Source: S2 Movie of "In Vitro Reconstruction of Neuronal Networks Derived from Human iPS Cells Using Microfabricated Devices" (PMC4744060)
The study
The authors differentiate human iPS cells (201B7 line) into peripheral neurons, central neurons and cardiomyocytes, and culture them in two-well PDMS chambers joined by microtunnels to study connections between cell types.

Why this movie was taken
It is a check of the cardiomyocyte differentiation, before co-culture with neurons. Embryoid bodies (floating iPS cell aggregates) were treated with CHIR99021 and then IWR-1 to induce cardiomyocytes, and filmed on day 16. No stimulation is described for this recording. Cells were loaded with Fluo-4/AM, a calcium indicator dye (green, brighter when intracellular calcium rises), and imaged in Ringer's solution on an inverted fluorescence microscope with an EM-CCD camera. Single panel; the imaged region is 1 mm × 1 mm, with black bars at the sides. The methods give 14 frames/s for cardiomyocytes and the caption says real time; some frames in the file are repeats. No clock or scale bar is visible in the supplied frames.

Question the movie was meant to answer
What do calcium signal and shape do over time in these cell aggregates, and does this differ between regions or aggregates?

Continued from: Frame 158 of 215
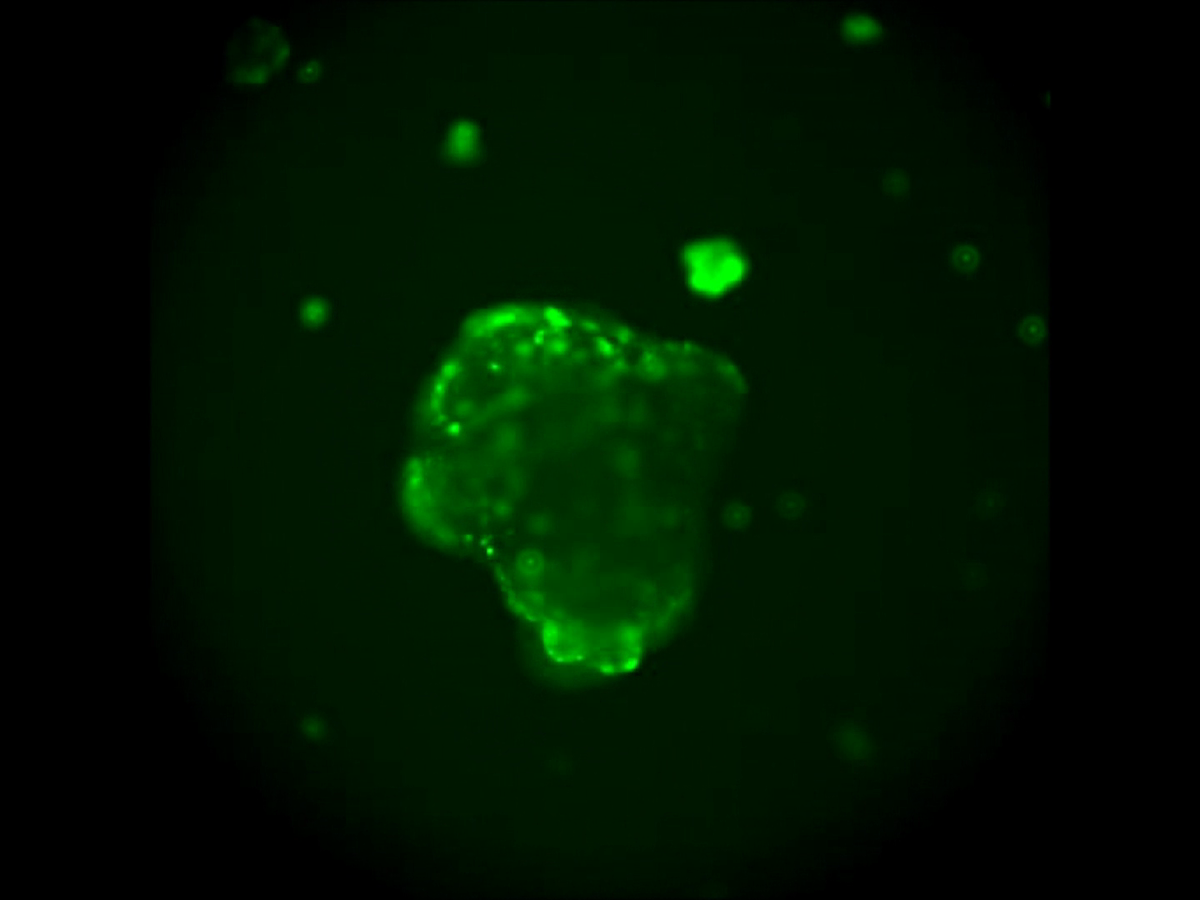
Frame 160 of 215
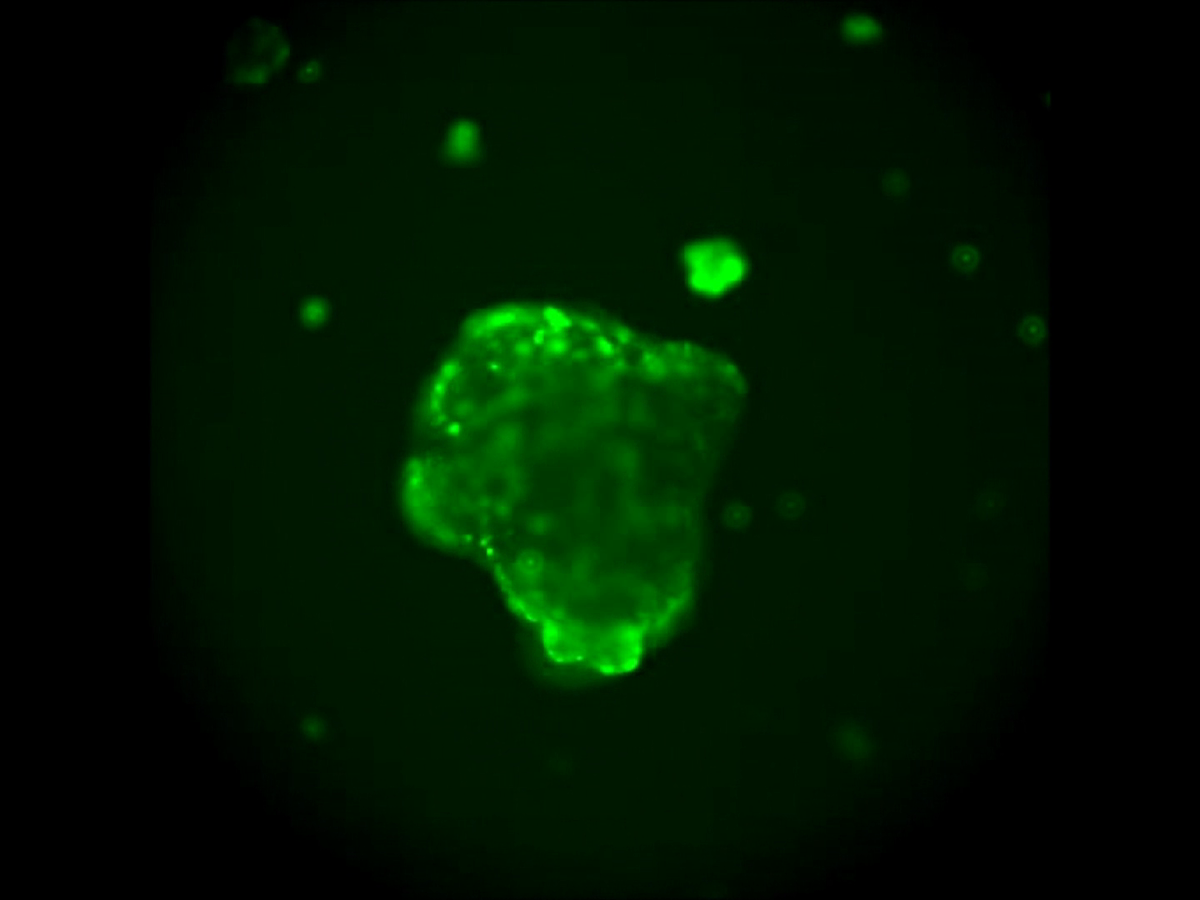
The embryoid body's third spontaneous beat is now confirmed, because the calcium rise that began at the lower end has spread through most of the tissue. After one unchanged frame, probably a repeat, Fluo-4 signal jumps in the lower tip, both lower flanks and the interior, and rises less in the upper-right lobe, left lobe and upper rim. The unsaturated neighbours stay steady.

The second beat showed the same lower-first order and the same one-captured-frame lag, so the sequence is a property of the tissue, not chance. A stable pacemaker near the lower end could produce it, as could lower cells that raise calcium faster after a shared action potential. Onsets two and three are 37 captured frames apart, about 2.6 s, and matching points on the first two upstrokes are almost equally far apart, which supports regular automaticity.

The separate cluster does not join in, again fitting independent pacing. The surface spots at the left indentation have barely begun to move; in the second beat, too, movement became clear only after calcium had risen across the tissue.

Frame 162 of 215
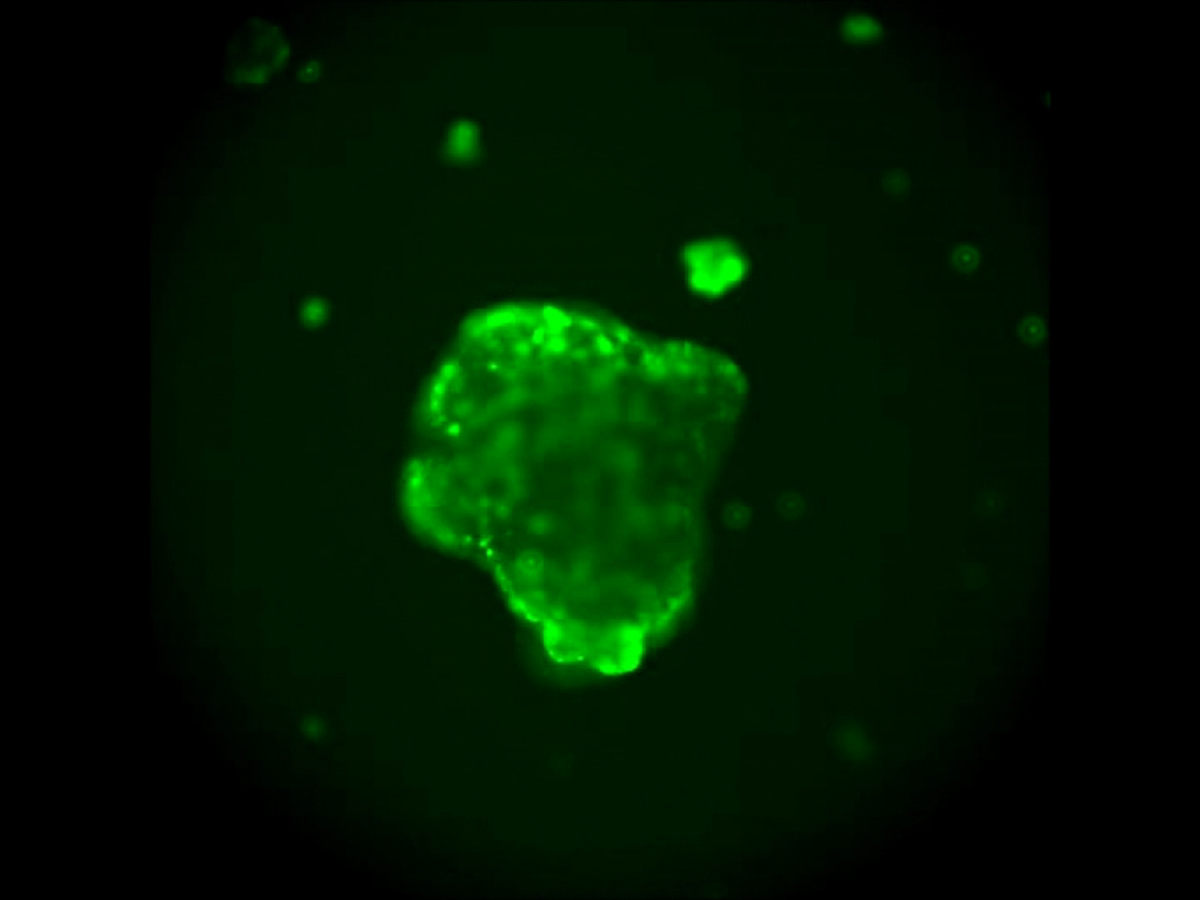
The third beat now recruits the upper tissue strongly, so the embryoid body repeats the sequence of its second beat at almost the same pace. After one frame with no visible change, probably a repeat, Fluo-4 signal steps up across the upper rim, upper-right lobe, left lobe and upper interior. The right half of the lower tip also brightens toward saturation, while the lower interior and flanks gain less. The unsaturated neighbours stay steady.

This repeatable order suggests that fixed tissue properties, such as pacemaker position, coupling or the calcium handling of local cells, set the timing. Independent regional pacemakers would be expected to drift apart between beats. The upper tissue again reaches each level later and climbs more slowly, so a slower calcium upstroke there remains as plausible as slow conduction from below.

The spots at the left indentation shift by more than 1 µm in the same direction and at the same stage as in the second beat, so the mechanical response is as repeatable as the calcium. The separate cluster shows no matching rise.

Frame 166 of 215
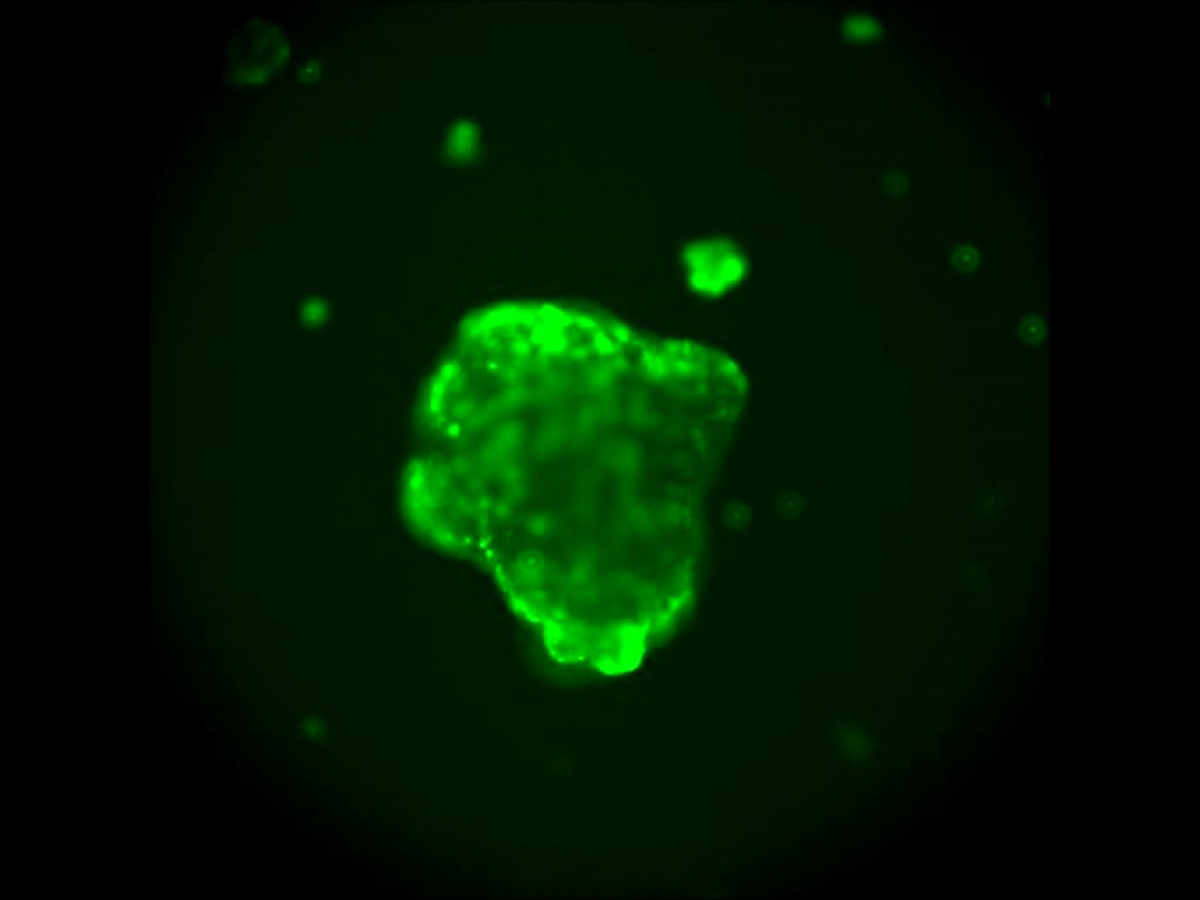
The third beat is still in its calcium upstroke, and the upper tissue of the embryoid body now gains most while the lower interior has nearly levelled off. Fluo-4 signal climbs in small steps: upper-rim cells merge into a larger saturated patch, and the upper-right lobe, left lobe and upper interior brighten together. The right half of the lower tip also fills to saturation, hiding any further rise there.

The second beat looked much the same at this stage, so these regional differences recur from beat to beat without obvious alternation in strength. The prolonged upper rise again shows no sharp front. It probably reflects calcium entry continuing through a long action-potential plateau, or slow release and inward diffusion in immature cells, rather than conduction delay alone.

The unsaturated neighbours stay steady, and the separate cluster keeps its distinct lobes without a new beat. The main body's surface spots move a further micrometre and come close to the displacement they reached in the second beat, so contraction nears its full size before the upper tissue reaches its calcium peak.

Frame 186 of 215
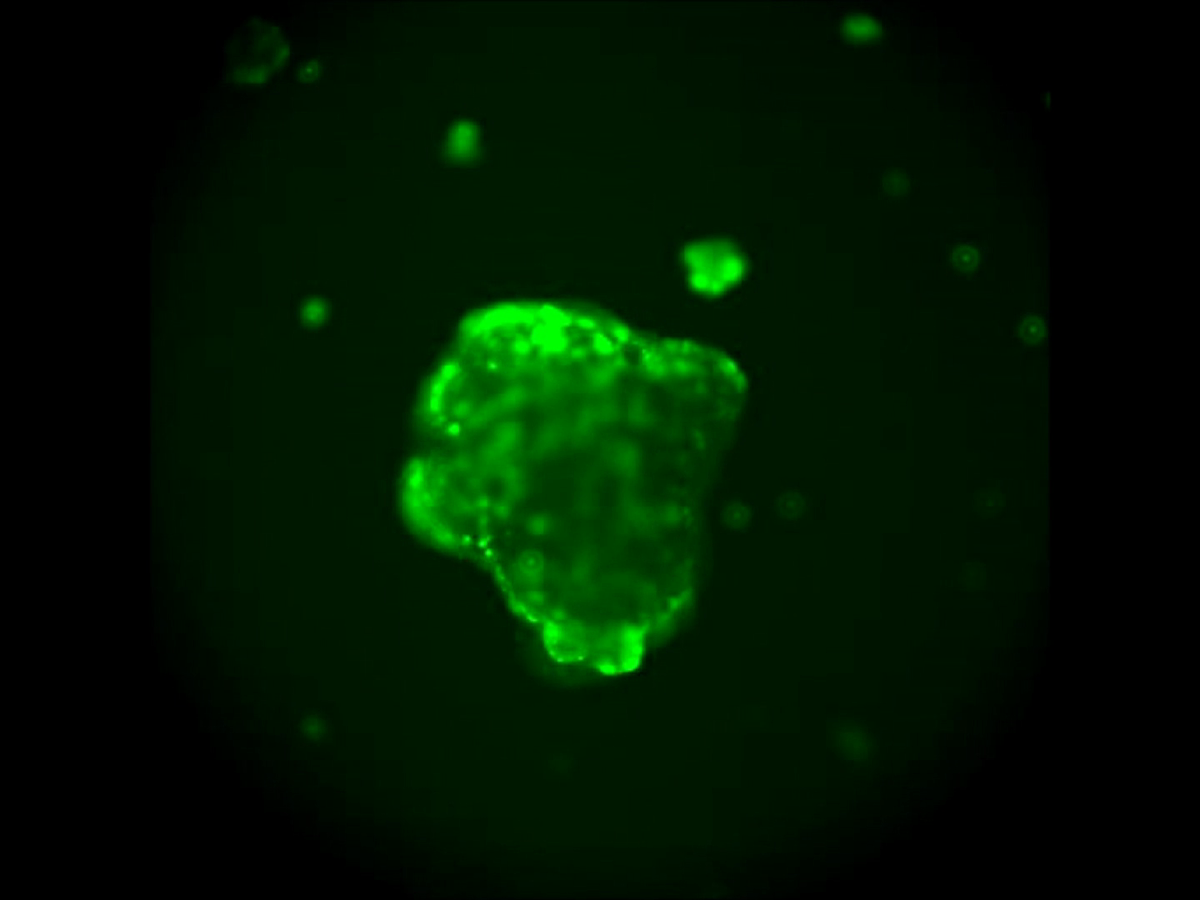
The embryoid body passes the calcium peak of its third beat and begins to recover, with the lower tissue turning first. Fluo-4 signal in the upper rim, upper interior and left lobe climbs a little further and crests, while the lower interior, flanks and tip are already fading. The upper tissue then dims too, and its saturated patch breaks back into individual cells. The second beat also recovered lower-first, so the regional lag spans the whole transient. The upper cells, which rise more slowly, probably also sustain calcium entry or release longer before SERCA and the sodium-calcium exchanger overtake it.

The surface spots hold their displacement of about 3 µm through the peak and then start back. At the peak the left side has moved toward the lower end, the lower tip sideways and the upper-right corner the opposite way, a twist of about half a degree with no overall narrowing. Uneven contraction of a lobed aggregate would do this, and part of the shortening may lie along the viewing axis. The clearer gap at the upper-right notch may be part of the same movement, although contrast also changes there. The separate cluster dims slightly with no new beat, consistent with its own slower recovery.

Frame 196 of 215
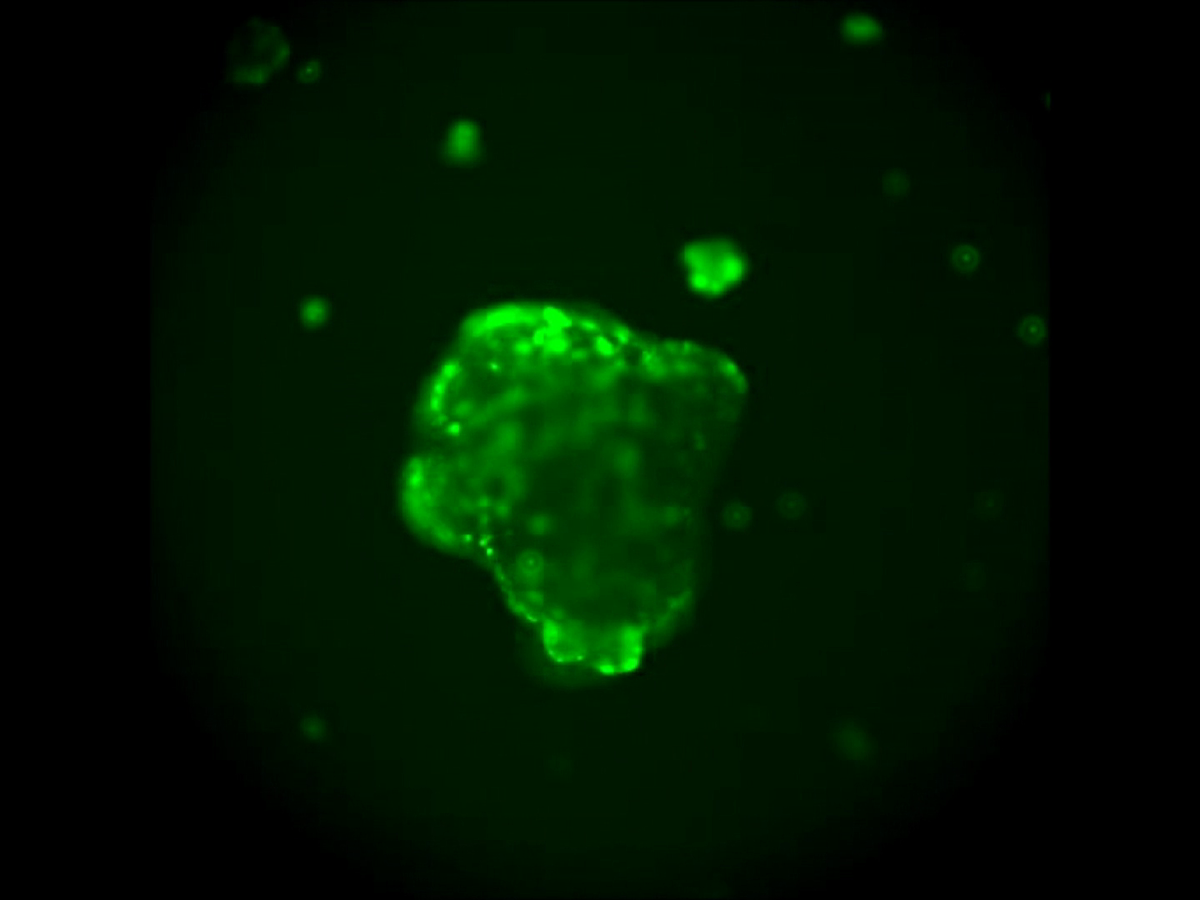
The embryoid body is steadily clearing calcium from its third beat and relengthening. Fluo-4 signal falls smoothly in the upper rim, left lobe and interior, and the lower tip fades slightly. The lower tissue is already below a quarter of its rise while the upper tissue is near 40%. The saturated upper patch keeps shrinking into separate cells, and no region rebounds. The same gradual decline has followed all three peaks, so slow removal by SERCA and the sodium-calcium exchanger probably limits recovery from beat to beat.

The spots at the left indentation move back by nearly 2 µm and almost reach rest, at the same stage of recovery as in both earlier beats. Contraction therefore ends while calcium is still well above its diastolic level in the upper tissue, as expected if the myofilaments need more calcium than the dye needs to shine.

The separate cluster dims only slightly and still has not fired again. More time has passed since its last onset than separates the main body's beats, so it probably has a slower pacemaker, perhaps from fewer or differently matured pacing cells.

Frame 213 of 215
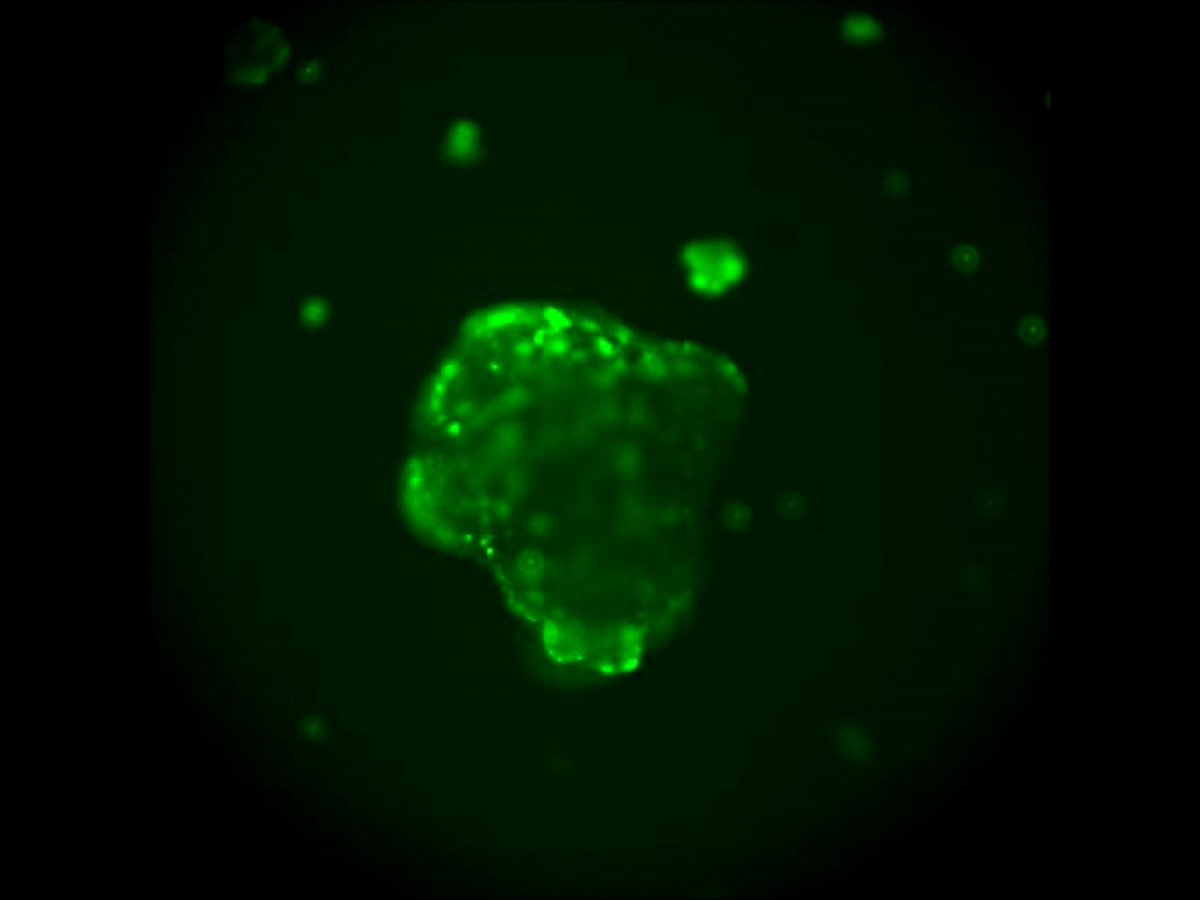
The main embryoid body is in the slow tail of its third beat, and its cardiomyocytes have not fired again. Fluo-4 signal drifts down together in the upper interior, left lobe, right side and lower tip. Upper-rim cells separate further, leaving the persistently bright cells and surface spots seen at earlier diastoles. SERCA and the sodium-calcium exchanger probably still set this pace. The beats are spaced by just under 80 frames, about 2.6 s, so a fourth would be expected only after the recording ends; the quiet lower end therefore fits regular automaticity.

The separate cluster keeps its distinct lobes, dims by only a few percent and starts no new beat. Its fall after its onset retraces its fall at the start of the movie about 126 frames later, so its own cycle is probably near 4.2 s and its next beat also lies beyond the end. With one onset seen, whether that rhythm is regular remains a guess.

The surface spots of the main body drift the last fraction of a micrometre back to rest. The movie thus supports spontaneous, regionally ordered calcium cycling in the main body, with a small, repeatable contraction in each beat; contraction of the cluster is not shown.

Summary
The main embryoid body behaves as coupled cardiomyocytes that pace themselves and contract slightly. Each beat raises Fluo-4 signal at the lower end first, then through the middle to the upper and left tissue. Recovery is slow and also lower-first. L-type calcium entry, perhaps with store release, probably drives the rise; SERCA and the sodium-calcium exchanger probably drive the fall.

The first beat had already begun by frame 1, whose signal levels fall between those of frames 160 and 162. Its lower tissue peaks near frames 8–10 and its upper tissue near frames 12–14. The second and third onsets come near frames 79 and 158. Beats are just under 80 frames apart, about 2.6 s at 14 captured frames per second. The separate cluster dims from an earlier high, fires at about frame 100, peaks near frame 115, and then recovers without firing again.

With every beat of the main body, bright surface cells shift by 2–3 µm and return, while loose clumps nearby stay still. The shift starts about 0.14 s after calcium rises at the lower end, holds through the peak, and is nearly gone while upper calcium is still raised.

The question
The movie answers for calcium and, more modestly, for shape. Calcium cycles without described stimulation in both aggregates: compare frames 44, 87, 160 and 213 for the main body, and frames 106 to 134 for the cluster. Regions differ: the lower end leads (79–83, 158–162) and recovers first (12–23, 106, 186), while the upper rim rises later and more slowly (12, 87, 166). Aggregates differ too, since the cluster fires while the main body recovers. The other neighbouring clumps stay nearly steady. The main body's outline changes little, but its surface moves with each beat (81–87, 160–166) and relengthens (31–44, 106–117, 186–196). The movement is mostly a twist of about half a degree without overall narrowing, so true shortening may be uneven or along the viewing axis. The cluster's shape cannot be separated from its glow.

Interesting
1. The lower end leads and the upper tissue has a slower, longer transient. The delay, about 0.12 s over 0.3 mm, would mean conduction at about 3 mm/s, roughly a tenth of that in day-18 stem-cell-derived cardiomyocyte sheets (PMC5339708). It could reflect poor coupling or cells with different calcium handling. The order is certain, the cause is not. Faster voltage and calcium imaging together, followed by HCN4 and chamber-marker staining, could separate them.

2. The cluster is slower than the main body. Its two declines overlap when shifted by about 126 frames, which suggests a cycle near 4.2 s against 2.6 s. Independent timing is well supported; a regular slower rhythm is not, with one onset seen. Longer recordings at lower exposure, with HCN block by ivabradine, would test pacing and its mechanism.

3. Strong calcium cycling gives only a small in-plane movement. The companion movie of day-16 aggregates from the same study shows larger jerks, around 10 µm or more in places. Sarcomeres may be sparse here, stiff non-muscle tissue may restrain them, or the dye may weaken them, since Fluo-4 and related dyes impair contraction dose-dependently in iPS-derived cardiomyocytes (PMC10659987). I am confident of the beat-locked movement, not of how much force it represents. Brightfield motion tracking before and after dye loading, side-view imaging, and troponin T and α-actinin staining would help.

